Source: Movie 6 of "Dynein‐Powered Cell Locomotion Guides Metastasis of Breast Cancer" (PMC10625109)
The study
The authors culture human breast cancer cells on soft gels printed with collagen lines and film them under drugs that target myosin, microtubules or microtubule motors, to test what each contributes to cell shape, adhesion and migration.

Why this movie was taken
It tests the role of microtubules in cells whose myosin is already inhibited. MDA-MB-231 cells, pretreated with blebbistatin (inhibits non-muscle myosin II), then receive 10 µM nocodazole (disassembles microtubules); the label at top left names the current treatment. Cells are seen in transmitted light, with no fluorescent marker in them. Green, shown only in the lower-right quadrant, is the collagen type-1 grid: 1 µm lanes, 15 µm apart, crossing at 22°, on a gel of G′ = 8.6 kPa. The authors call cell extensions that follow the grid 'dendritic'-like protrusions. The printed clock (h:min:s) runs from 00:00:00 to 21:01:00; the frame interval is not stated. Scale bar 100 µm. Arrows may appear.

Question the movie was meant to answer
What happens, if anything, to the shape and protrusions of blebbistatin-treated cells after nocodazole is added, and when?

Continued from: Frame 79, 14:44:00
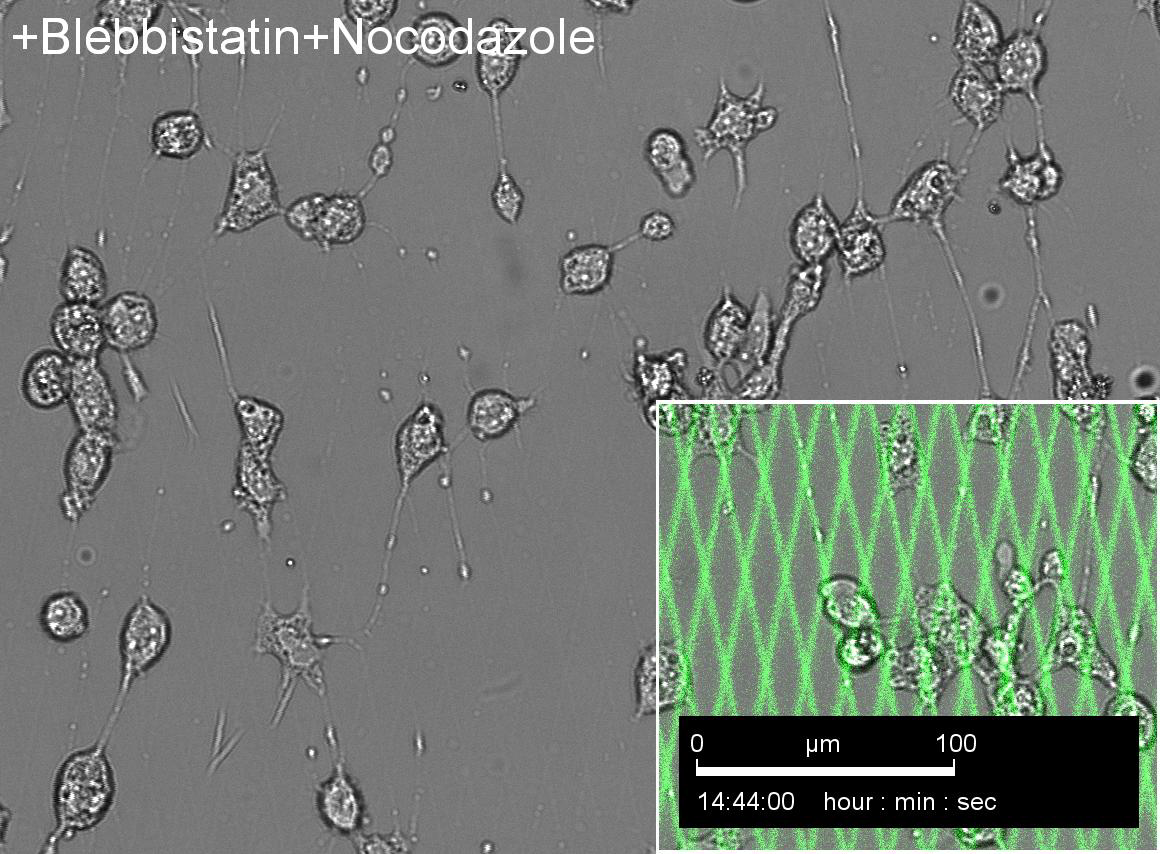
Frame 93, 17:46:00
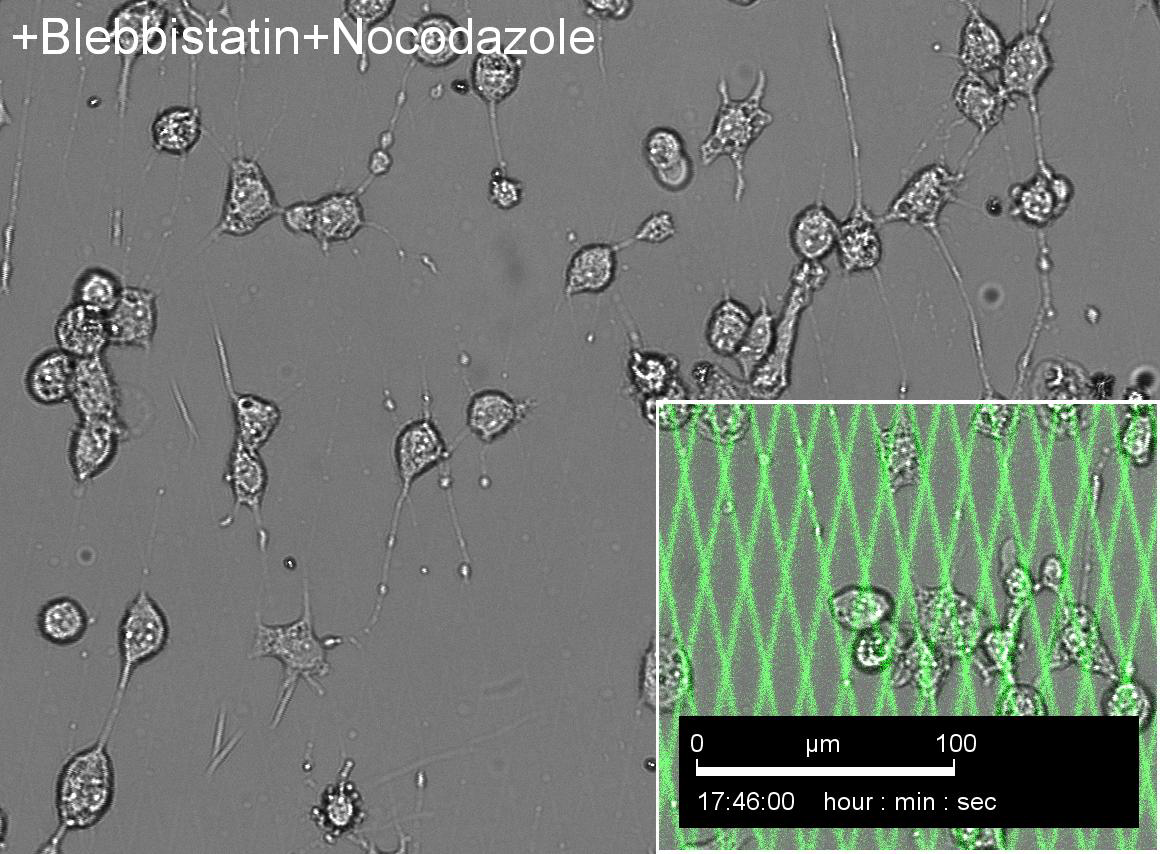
Most surviving cells have nearly finished compacting, and a few now appear to be dying more than nine hours after nocodazole. The lower-centre cell that had shrunk to an oval becomes ringed with small knobs by 15:10 and stays shrunken and fragmented, while most of its beaded tail disappears. This resembles apoptosis, so its late collapse in the last interval was probably the onset of death rather than delayed compaction. Prolonged microtubule loss, blebbistatin toxicity or light damage could all contribute.

The cell just above the grid inset near the right edge dies differently. It loses its ragged outline by 16:41, rounds by 17:20, is still whole at 17:33, and by 17:46 has abruptly become a pale halo around clumped remains in the same place. So sudden a loss of the cell edge fits membrane rupture and lysis. The upper-centre spindle contracts into a small knobbed mass as its parent body rounds.

The star-shaped cell still keeps short prongs, and several anchored processes persist. Adhesion and actin therefore probably still maintain local extensions, but no cell rebuilds a branched shape.

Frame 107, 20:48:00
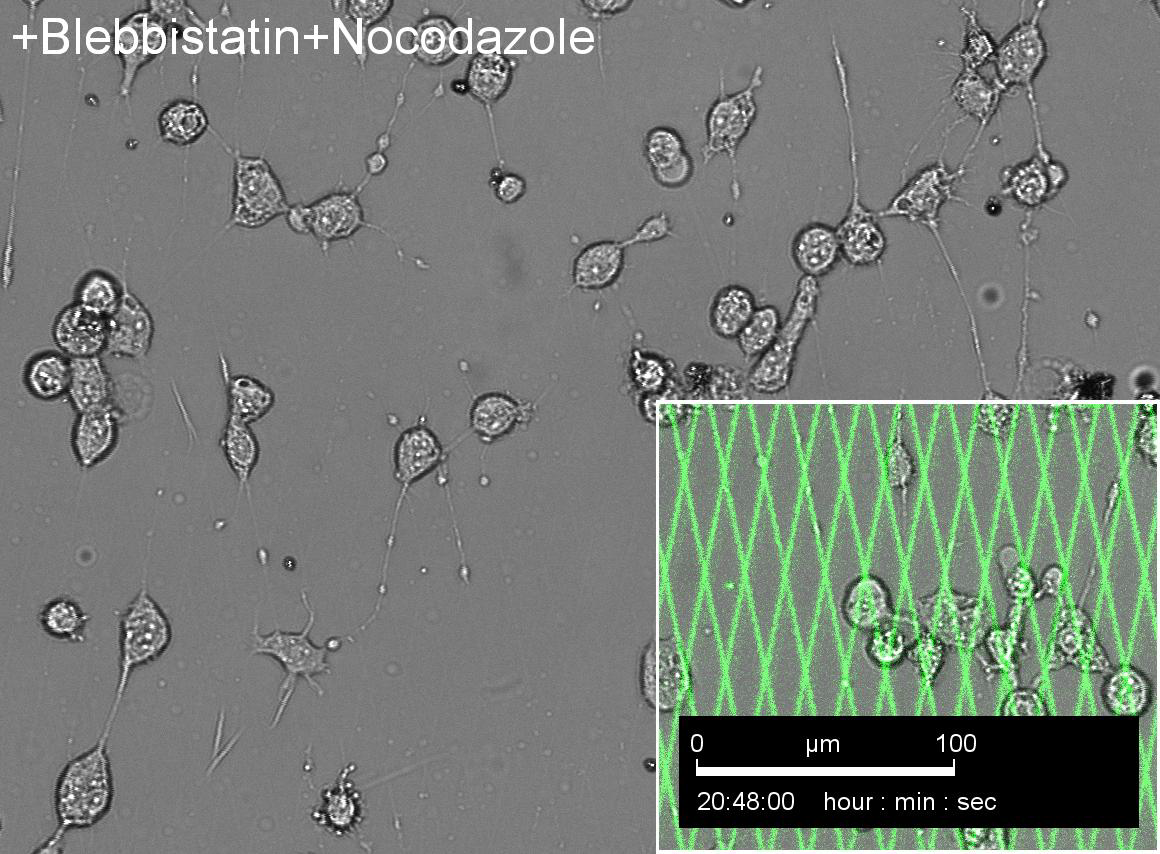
The cells continue to compact slowly more than 15 hours after nocodazole, and even some of the resistant short prongs now give way. The star-shaped cell's stubby lower prong thins to a thread by about 18:38, leaving a bead on the lane. Its body smooths into an oval, one of its two upper prongs fades to a thread near the end, and the other and a small lower corner remain. Actin and adhesion therefore held those prongs for hours but not indefinitely.

Some late changes look like cell damage rather than shape control. A flat cell beside the grid inset's upper-left corner turns into a diffuse, granular remnant by about 18:12, probably by lysis. The small lower-left cell, round since about 10:11, becomes knobbed and shrunken near the end, which fits death after mitotic arrest but does not prove it. The top cell of the upper-right cluster also shrinks to a small spiky mass. Within the grid inset, a clear flap that has long projected from one small round cell swells into a balloon about 8 µm wide around 19:17, probably membrane off a weakened cortex. Dark, spiky clumps growing beside the two lysed cells look like drug precipitate; blebbistatin precipitates over hours above its solubility (PMC4886532), so its dose may be falling.

Other cells stay attached, and anchored threads persist, but no branched shape or sustained travel returns.

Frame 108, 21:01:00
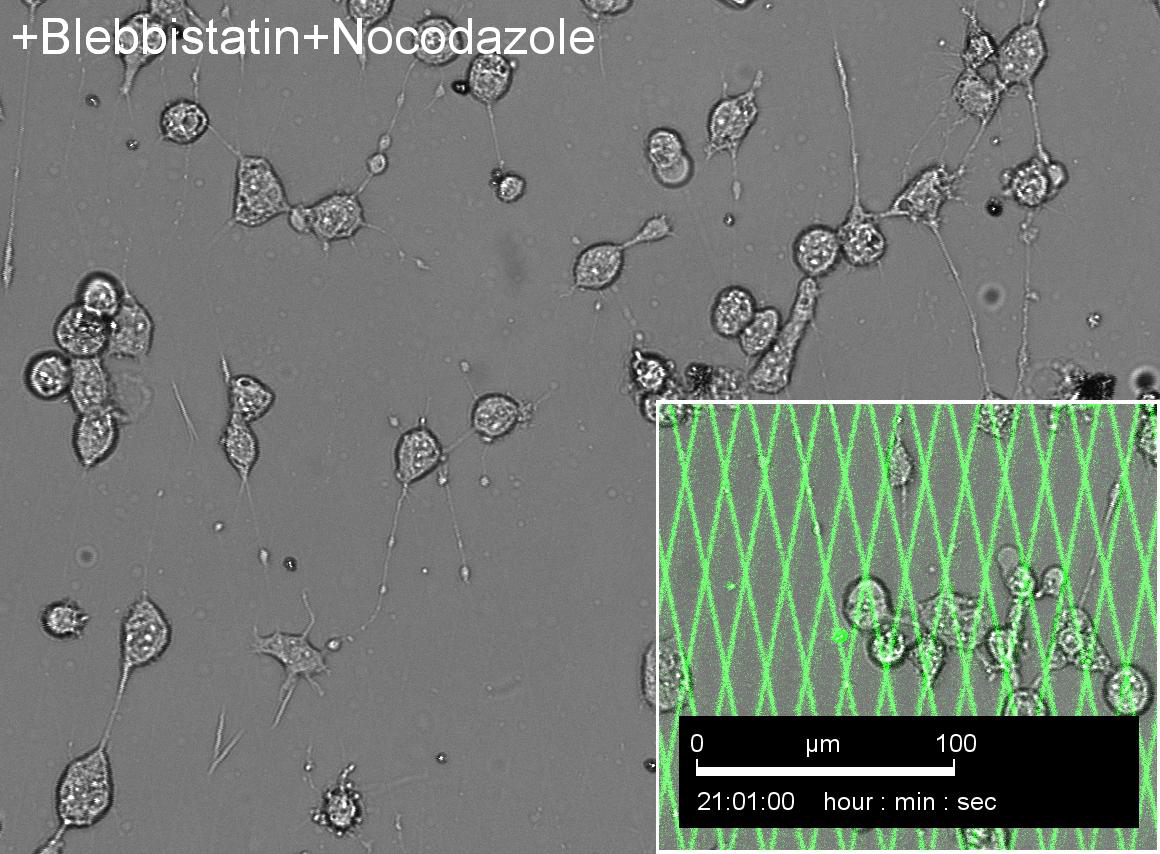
The cells barely change over these last 13 minutes, so the compact, nearly stationary state reached after nocodazole is stable on this timescale. Ovals, anchored threads and the star-shaped cell's remaining upper prong all persist, and so does the balloon-like bulge within the grid inset. A pale, rounded blister beside the left cluster becomes slightly fainter, perhaps by deflating or drifting out of focus.

Across the movie, blebbistatin-treated cells kept branching and moving until nocodazole; their long processes thinned and beaded within about 26 minutes, and most branched shapes were lost by about two hours. This supports microtubules sustaining the 'dendritic'-like shape when myosin II is inhibited, while collagen adhesion and actin probably hold the remaining prongs and threads. Residual myosin activity cannot be excluded. The later deaths and blisters may reflect prolonged drug or light exposure, so the early collapse is the stronger evidence.

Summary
MDA-MB-231 cells grip the printed collagen lanes. Actin probably drives their edges outward, microtubules support long extensions, and cortical and membrane tension, normally with myosin II, draw them in. Under blebbistatin alone (0:00 to about 5:12), cells kept long, forked processes, explored and migrated; one travelled about 100 µm, and many spread further. A few rounded, and vacuoles began to collect around nuclei from about 4:00, so both belong to the baseline.

Thirteen minutes after nocodazole (5:25), most processes remained. By 5:38 many shafts had thinned to threads or beads while their tips stayed on the lanes. By about 7:09 most branched shapes were lost, and by 8:40 bodies were compact wedges, spindles or lumps with more conspicuous vacuoles. Travel nearly stopped, with bodies typically shifting only a few micrometres in three hours, and they slowly smoothed into ovals through 17:46. From about 15:10 a few cells looked as if they were dying, one by abrupt lysis between 17:33 and 17:46. At 21:01 no cell had rebuilt a branched shape, although short prongs and anchored threads persisted. Microtubules therefore seem to carry the long processes when myosin is inhibited; actin and adhesion probably hold the remnants.

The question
Yes, shape changes: after nocodazole, blebbistatin-treated cells lose most 'dendritic'-like protrusions and become compact. Little general change shows at 5:25; thinning and beading are widespread at 5:38, about 26 minutes after addition; most branching is gone by about 7:09, as 8:40 confirms. Slower rounding follows through 21:01, without recovery.

The movie answers what happens and when clearly, but the mechanism only partly. The shared change after a branched five-hour baseline favours microtubule loss. In another movie of the study (Movie 3), cells under blebbistatin alone on a stiffer gel still branch at 12:32, though many round up. Microtubules and myosin activity are not visible, and this movie has no matched blebbistatin-only or washout control. Late rounding and death could reflect toxicity or light, and growing dark clumps that look like drug precipitate mean that the late dose is uncertain.

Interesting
1. Shafts fail before tips: beads and threads stay on the lanes from 5:38 to 21:01. Adhesions may outlast the microtubule-supported shaft, with membrane tension causing pearling. The pattern is clear, the cause a guess. Film labelled membrane, paxillin and tubulin, and alter membrane tension.

2. Some cytoplasm pools in lobes instead of returning. The upper-centre tail refills by 8:40, then condenses into a knobbed mass by 17:46; the lobe above the grid inset stays tethered to the end. These may be nearly isolated, nucleus-free compartments. Pooling is fairly certain, isolation is not. Label nuclei and photobleach a cytoplasmic dye.

3. The spiky lower-centre cell pulls in a neighbour's stranded tail tip: a thin thread joins them at 5:38, and by 8:40 the tip has moved sideways across the lanes to become a spike on the cell. Force therefore persists under both drugs, from residual myosin, actin or an elastic membrane thread. The movement is clear, its source unknown. Label each cell's membrane separately, and repeat with latrunculin or a ROCK inhibitor.

